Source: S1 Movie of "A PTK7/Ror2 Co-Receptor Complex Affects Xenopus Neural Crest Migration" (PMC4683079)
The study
The authors cut cranial neural crest out of Xenopus embryos at about stage 16-17, place pieces on fibronectin-coated chamber slides, let them adhere and film them live. They test what PTK7, a transmembrane pseudokinase linked to Wnt/planar cell polarity signalling, does in these cells.

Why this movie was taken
It compares two explants side by side. Left ("Co MO"): from an embryo injected with a control morpholino. Right ("PTK7 MO"): from an embryo injected with morpholinos that knock down PTK7 (7.5 ng in each case). Both express membrane-targeted GFP (green, cell outlines) and H2B-mCherry (red, nuclei). Spinning disk microscope, 10x objective, NA 0.45. The printed clock runs from 0 to about 4 h 56 min; the file has 75 frames, so about 4 min per frame if evenly spaced. Scale bar 50 µm.

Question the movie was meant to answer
How do the shape, movement and arrangement of the cells in each explant change over about five hours, and do the two explants differ?

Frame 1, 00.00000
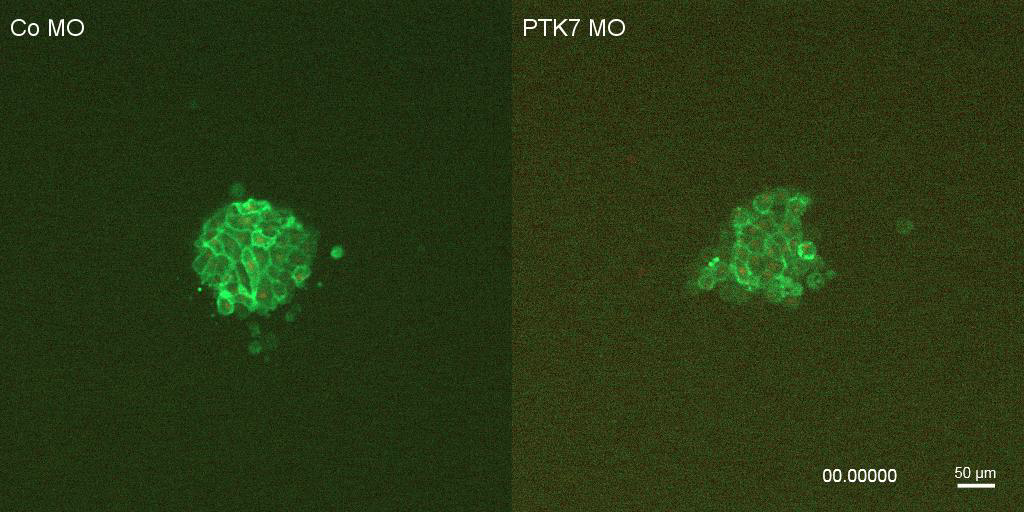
Cranial neural crest cells begin as a cohesive epithelial-like group, then undergo epithelial-to-mesenchymal transition. In Xenopus explants generally, they grip fibronectin through integrins, and rim cells extend Rac-driven lamellipodia toward free space. Where cells collide, cadherin contacts and Wnt/planar cell polarity signalling through RhoA collapse the protrusions (contact inhibition of locomotion), so the group spreads outward and later disperses. PTK7 lacks kinase activity and probably acts as a co-receptor in this pathway, so the knockdown asks whether crest cells still polarise, spread and separate without it.

At time zero neither explant has visibly begun migrating. The control cells are packed into a rounded cluster about 160-170 µm across, with membrane-GFP tracing continuous borders between polygonal and some elongated cells, and H2B-mCherry faintly marking nuclei. Its smooth rim shows no broad lamellipodia, though thin ones could be missed at 10x. The PTK7-depleted cells also hold together, but in a slightly smaller, irregular cluster with several rounded cells at its edge. That difference could simply reflect dissection or uneven attachment, so it cannot yet be credited to PTK7 loss. The few isolated round cells beside both explants were probably shed during cutting rather than having migrated out.

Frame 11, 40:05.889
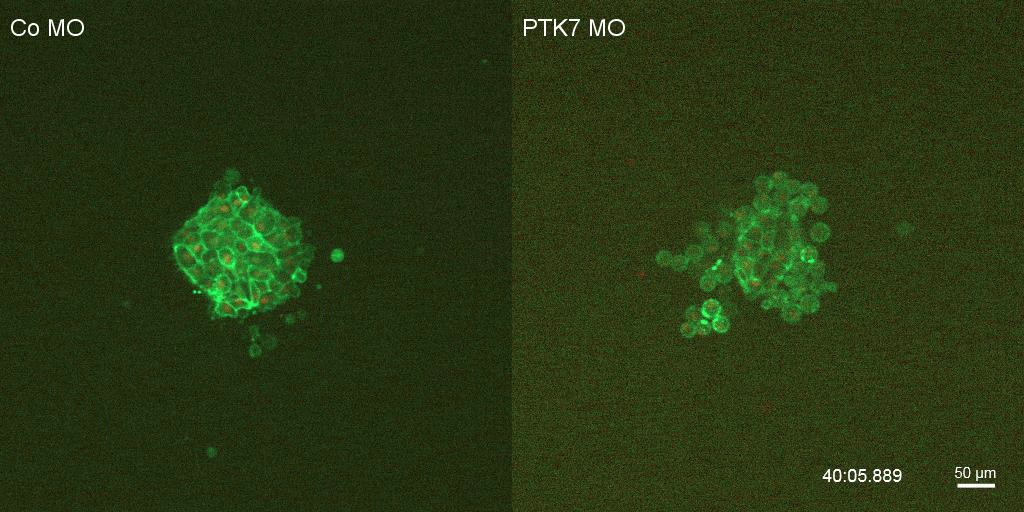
The control crest cells have begun to spread as a sheet while keeping their contacts, whereas the PTK7-depleted cells keep a cohesive core and collect round, unspread cells around it. In the control, one flank advances gradually by about 25 µm over 40 min and the explant gains about 17% in area. The outline turns from round to angular, and membrane-GFP still traces continuous borders, which fits rim cells gripping fibronectin and pulling on attached neighbours; lamellipodia are not resolved.

The PTK7-depleted explant also covers more area, but mostly because round cells appear at its margin, some joined in a short chain. Several are first blurred and then sharpen in place, so they are probably settling from above into focus rather than crawling out. Between 24 and 28 min a clump of about five round cells appears beside the core. That is too abrupt for crawling, so it probably dropped or drifted in. No cell visibly flattens. PTK7 loss may weaken cell–cell or matrix adhesion, but poor attachment or dissection damage could produce the same picture.

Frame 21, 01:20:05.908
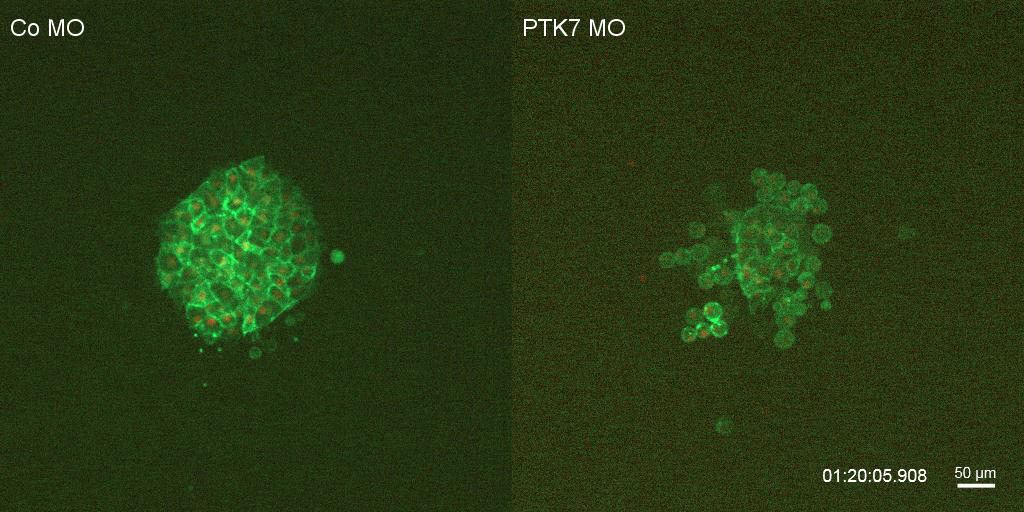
The control crest cells are now spreading collectively, widening from roughly 185 to 220-250 µm across in 40 minutes while membrane-GFP still outlines a continuous sheet. Until about 72 min, straight margins run between pointed corners, as expected if anchored corner cells pull a contractile edge taut; cells between them then advance and the outline rounds out. From about 48 min, the rim facing the isolated round cell puts out a narrow, pale process about 20-25 µm long that nearly reaches that cell; it shortens again and is lost in the advancing margin by 80 min. It is probably an exploring protrusion, though a tethered out-of-focus cell could look similar. Flattening and a pile of cells settling into a thinner layer probably account for much of the growth. No cell has clearly migrated away.

The PTK7-depleted rim cells show no comparable advance; most stay round and nearly in place. Their core, however, rounds up: one side becomes a smooth, convex, bright margin between about 48 and 68 min, as if contractile cells pulled a shared edge taut, and fades by 80 min. By then a few core-edge cells look angular, hinting that some can attach. Contact and contractility therefore probably survive while spreading fails, though damage or weak initial adhesion remains possible.

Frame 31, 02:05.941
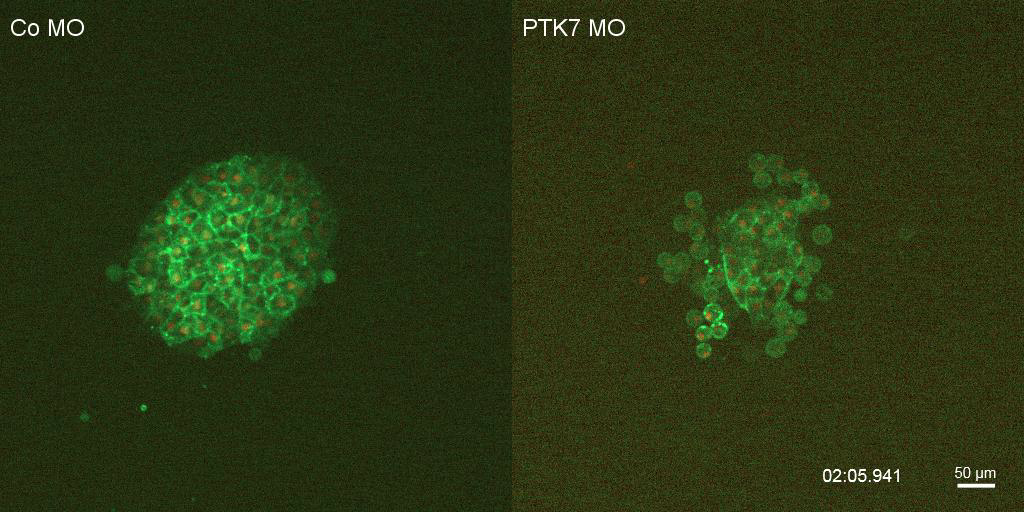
The control crest cells keep spreading as one sheet, reaching about 300 µm along the longer axis by 2 h and becoming oval because two opposite flanks advance most. The straight margins give way, the last between about 1:40 and 1:48, probably because neighbouring rim cells gain traction and move forward between the anchored corners. Faint outer cells on the flank near the isolated round cell suggest thin, flattened lamellae. By about 1:52 this flank reaches that cell, which then shifts some 30 µm along the rim by 2:00, so it is only loosely held. Membrane-GFP still joins cells throughout, so they have not dispersed. A round cell leaves the rim around 1:32 and is more than 100 µm away by 1:40, too fast for crawling, so it was probably loose and drifted off.

The PTK7-depleted rim cells stay round and only reshuffle locally. Their core again draws up bright, smooth margins, first along one lower edge from about 1:40 and clearly on both sides from 1:52, perhaps membranes pulled taut by attached cells. Contact and some tension therefore seem to persist in the core, while outward spreading remains weak; poor explant health could still contribute.

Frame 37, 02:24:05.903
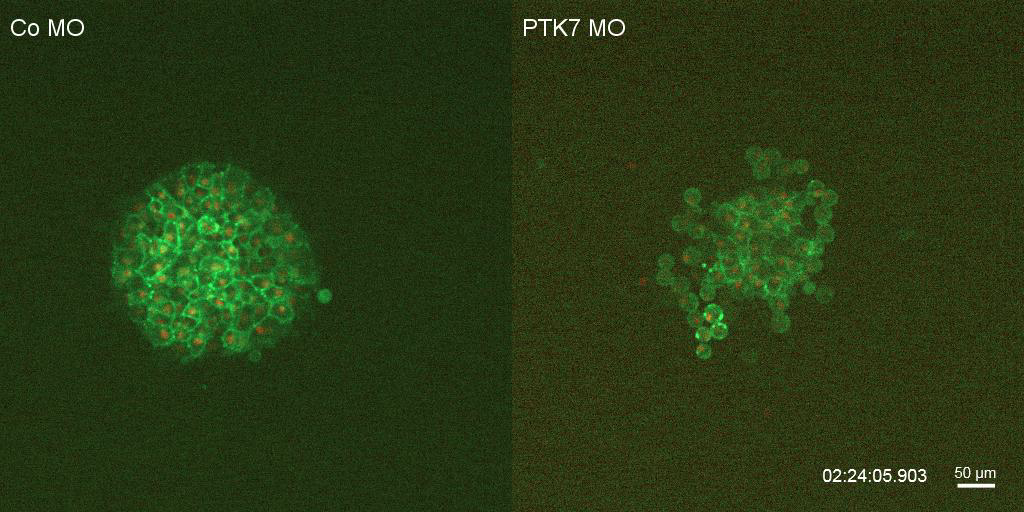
The control crest cells stop gaining area and instead shift and round up as one cohesive unit. The flank facing away from the isolated round cell advances about 15-25 µm at a steady pace, while the opposite flank, above that cell, withdraws by up to 50 µm, nearly all of it between 2:08 and 2:24 (about 3 µm/min). The oval becomes a disc about 275 µm across, and a fixed speck nearby rules out stage drift. Cells on the withdrawing side probably lost grip on fibronectin, so cortical tension and persistent contacts pulled them back toward better-anchored neighbours; directed collective crawling is less certain. Spreading at that flank was therefore reversible. Membrane-GFP borders remodel inside, yet no cells disperse.

The PTK7-depleted core loses its smooth, bright margin between about 2:04 and 2:12, as it becomes broader, shorter and more irregular, drawing some nearby round cells inward. That tension, if it was tension, was thus transient. Core cells still remodel and hold contacts, but rim cells remain round without visible lamellae, so depletion has not left the explant inert; it still fails to spread.

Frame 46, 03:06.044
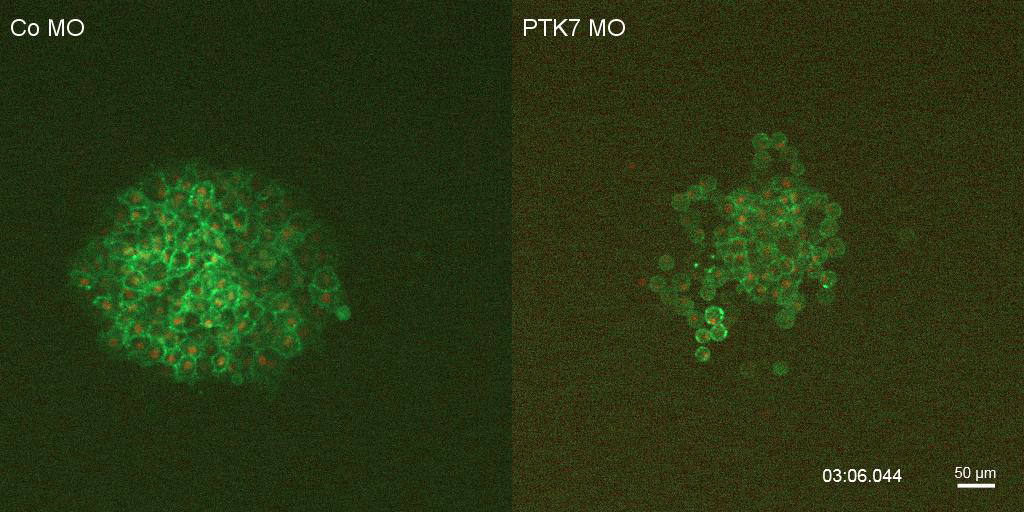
The control crest cells resume spreading after the retraction, so the loss of grip was local and partly reversible. From 2:24 to about 3:00 the explant gains nearly 40% in area and its long axis grows from roughly 285 to 355 µm. The flank that never retracted leads, advancing about 45 µm at over 1 µm/min, a pace that fits crawling. On the retracted side, the part beside the isolated round cell regains about 25 µm and reaches its former line, whereas the part above it, where the loss was greatest, recovers only about 10 µm. Cells on that side become dimmer with more widely spaced nuclei, as expected if they flatten on fibronectin while the centre stays crowded. A rim cell there contacts the isolated round cell, which moves outward with the margin, probably pushed or carried. Membrane-GFP still links neighbours, so this remains cohesive spreading rather than dispersal.

The PTK7-depleted cells still do not spread. The core remains compact, and the round rim cells regroup into short chains, some shifting by about a cell diameter. One round cell leaves and travels about 100 µm in 4 min, which is drift and shows poor anchorage. Weak adhesion or a failure to polarise could explain this, as could poor health.

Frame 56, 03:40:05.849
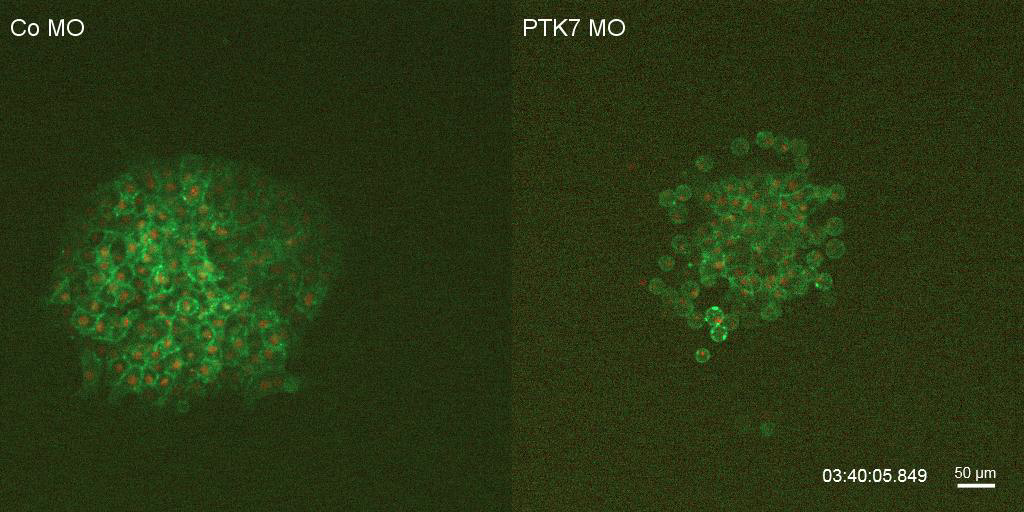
The control crest cells now crawl out along a new flank, and individual rim cells show a migratory shape. From about 3:04, a cell at the lower margin sends out a thin sheet that reaches about 40 µm by 3:08-3:12, then swings sideways by 3:28 rather than advancing further. Another flat, broad cell appears at the opposite end of that margin, with its nucleus well behind a dim leading area, and the lower corner on its side pushes out almost 50 µm by 3:40. These are the clearest lamellae so far, probably Rac-driven and gripping fibronectin. The flank that had retracted gains little, so traction has shifted to other parts of the rim. Membrane-GFP still links most cells, so none has dispersed. The isolated round cell separates from the rim by 3:08 and meets it again by 3:20, so any attachment between them is loose.

The PTK7-depleted core broadens by roughly a quarter in area, but its rim cells stay round without lamellae. One cell leaves the bright clump by 3:24, again suggesting poor anchorage. Depletion still matches failed polarised spreading, though poor health remains possible.

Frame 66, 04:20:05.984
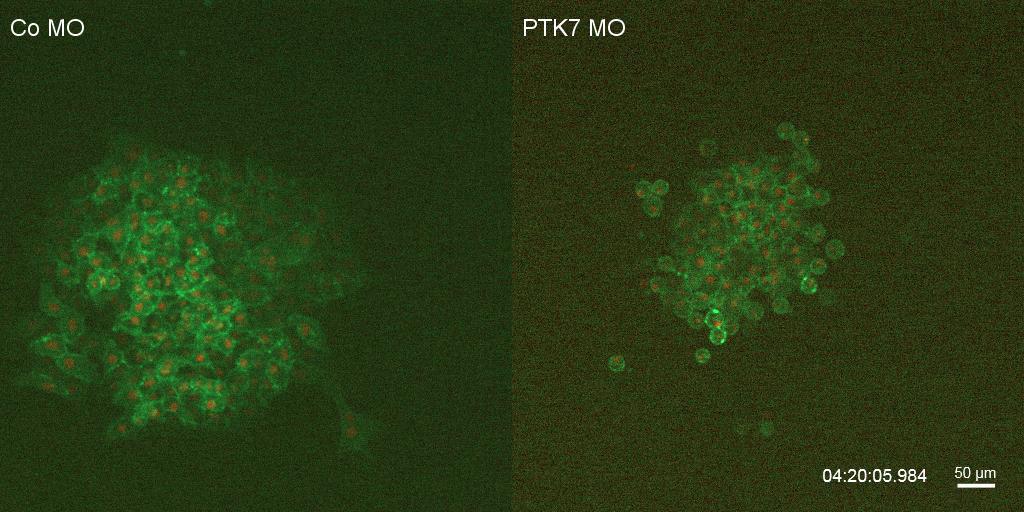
The control crest cells now begin to disperse, moving from cohesive spreading to single-cell migration. The flat cell at the corner of the lower margin crawls away: its nucleus moves about 130 µm in 40 min, the tail joining it to the rim lets go by 4:08, and its speed then reaches roughly 7 µm/min. It does not stay free: by 4:20 a long, thin process again bridges it to the rim as it slows to about 4 µm/min, probably renewed contact. At the opposite lower corner, angular cells advance as dark gaps open, though membrane-GFP still links several. Weakened contacts plus contact inhibition would explain the escape, but neither is measured. Several crest cells also divide inside the sheet: they round up, H2B-mCherry lines up as a metaphase plate, and in the clearest cases (about 3:56-4:08) two daughter nuclei separate. Proliferation and dispersal therefore run together.

The PTK7-depleted core now broadens, covering about 30% more area than at 3:40. Some of that is round cells rejoining it, but near 4:12-4:20 dimmer cells with spaced nuclei also appear along one flank, as expected if core cells flatten. Rim cells stay round without visible lamellae. Three shift outward together, and another lies over 100 µm away within one 4-min frame, probably by drift. No cell escapes by crawling.

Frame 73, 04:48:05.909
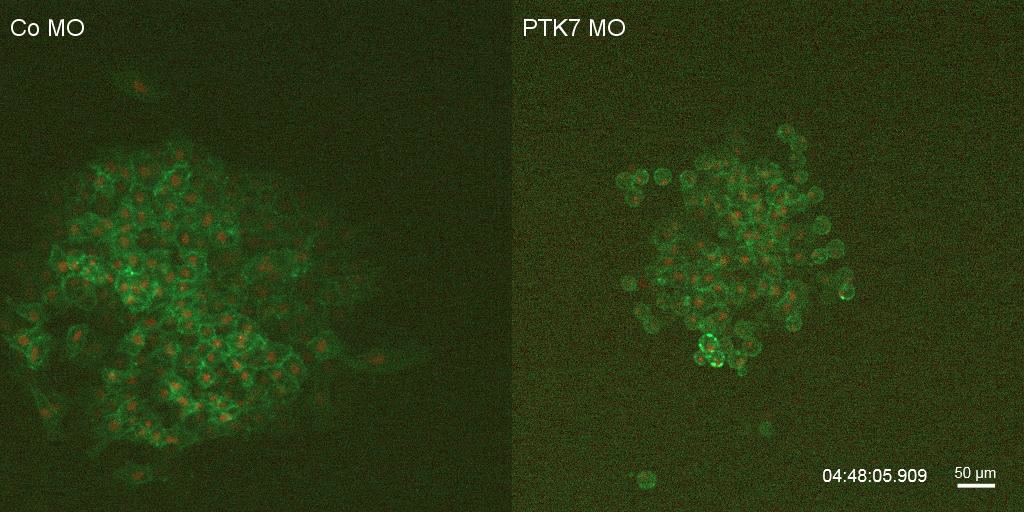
The control crest cells now disperse from several parts of the rim. A cell on the upper margin extends outward by 4:28, separates by 4:40 and is about 70 µm away by 4:48, and another detaches from the lower margin in the last few minutes. At the lower corner the gap widens, leaving angular cells singly or in small linked groups while membrane-GFP still joins the core. Neighbours are probably giving up junctions while pulling on fibronectin. The first escaper breaks its bridge to the rim by 4:24, but a rim cell then extends a sheet toward it and meets its trailing process around 4:32-4:36. It turns over the same minutes and travels some 70 µm alongside the rim, ending elongated with a long process pointing away. Its polarity is therefore labile, and renewed contact may have reset it.

The PTK7-depleted core, late and locally, begins to spread. Dim cells with spaced nuclei push one flank out by about 20 µm, and from about 4:32 a faint, flat tongue of membrane-GFP grows from the upper edge with a dim nucleus behind it. Some core cells can therefore attach and extend, though none escapes. Rim cells stay round, and several rejoin as a short chain toward the core. Two round cells jump over 100 µm in 4 min, which again means drift.

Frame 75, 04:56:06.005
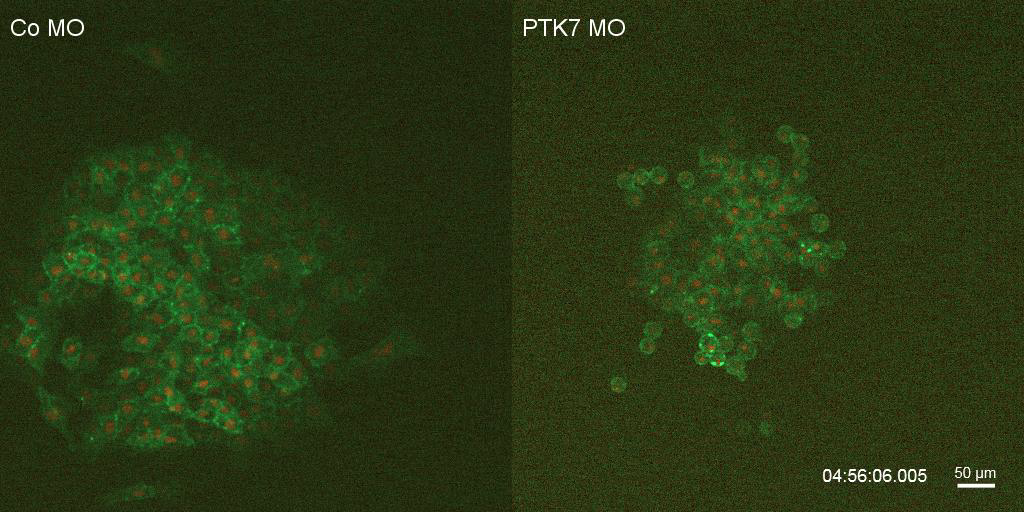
The control crest cells are still dispersing when the movie ends, and the freed cells now move as individuals. The cell that left the upper margin keeps heading outward, its nucleus covering about 45 µm in 8 min (5-6 µm/min), so its polarity persists. The cell beyond the lower margin moves about 20 µm further out, while the first escaper advances only about 15 µm and keeps its long process. Near the lower corner, gaps enlarge and extend among the cells, probably as junctions give way under traction on fibronectin. Membrane-GFP still joins much of the core, so dispersal is incomplete.

The PTK7-depleted core keeps spreading in two places while the rim cells stay round. One flank of dim, spaced cells advances about another 15 µm, and the flat tongue on the upper edge now reaches some 50 µm beyond the dense core, with two faint nuclei in line. These cells are probably crawling, but slowly (the nearer nucleus moves under 1 µm/min over the last half hour), and none is free. One rim cell leaves on a path of roughly 130 µm in 8 min without flattening, which indicates detachment and drift. At the end, depletion matches strongly delayed spreading and polarised migration; one explant pair cannot separate signalling, adhesion and health.

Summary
Cranial neural crest cells start as a cohesive group, grip fibronectin, spread together, then loosen contacts and migrate singly. The control explant follows this sequence. From a rounded cluster about 160-170 µm across, it spreads as a continuous sheet to about 300 µm by 2 h. One flank retracts by up to 50 µm between about 2:08 and 2:24, then the sheet spreads again, reaching about 350 µm by 3:00. Lamella-like sheets become clear from about 3:04. The first cell crawls free by 4:08, and others follow by 4:56, while much of the core stays joined and several cells divide (about 3:40-4:16). Integrin traction, Rac-driven protrusion and contact inhibition probably drive this, though none is measured here.

The PTK7-depleted explant keeps a cohesive core ringed by round cells; its long, fast displacements are drift. The core twice draws up a taut-looking margin (about 0:48-1:08 and 1:40-2:04). From 3:00 to 4:56 its area grows by roughly half, partly as round cells rejoin it and partly as core cells flatten. From about 4:32 a faint, flat tongue of one or two cells extends from it, but none escapes.

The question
The movie answers this partly. The difference between these two explants is clear. Control cells flatten, spread collectively (1:20, 3:00), take on elongated or broad-fronted shapes and disperse (4:20, 4:56). PTK7-depleted cells stay round at the rim, regroup in chains and never crawl free, although core cells begin to spread in the last hour. Spreading is strongly reduced and delayed rather than absent. In the paper's eight-hour movie (S3), another depleted explant likewise releases a few flattened cells only late.

The cause is not settled here. The depleted explant was slightly smaller and more irregular at 0:00, and this movie has one explant per condition and no rescue. Poor attachment, damage or ill health could mimic lost PTK7 signalling. Two companion movies help: at 63x (S2) depleted cells stay joined but push out round blebs while control cells form flat, pointed edges, and in S3 added Ror2 lets depleted cells flatten and disperse, so they can still migrate. A blebbing phenotype in PTK7 morphant crest is also reported later by this group (PMC8431534). Blebs are not resolved at 10x.

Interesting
1. The control sheet loses ground at one flank (about 2:08-2:24). By 3:00 part of it is back at its old line, but the part that lost most is still about 40 µm short. This could mean that adhesion turnover and whole-group tension compete before dispersal. The retraction is clear; the mechanism is a guess. Paxillin and myosin reporters, traction force microscopy and mild myosin inhibition would test it.

2. The first escaper breaks free by 4:08, is bridged to the rim again at 4:20, and turns at about 4:24-4:36 as a rim cell reaches it, then runs alongside the rim, while the upper-margin cell keeps heading outward. Renewed contact may reset polarity. The turn and contact are clear, but that one caused the other is uncertain. Higher-magnification imaging of Rac and RhoA biosensors, with laser removal of the neighbour, would test it.

3. The depleted core spreads late while its rim cells stay round, the reverse of a control sheet, whose rim cells flatten first. Core cells may attach late, or the round cells may be blebbing, unattached, damaged or differently dosed. The broadening and the flat tongue are visible; their cause is uncertain. Longer movies, viability dyes, adhesion assays, mosaic explants and morpholino-resistant PTK7 would separate these.

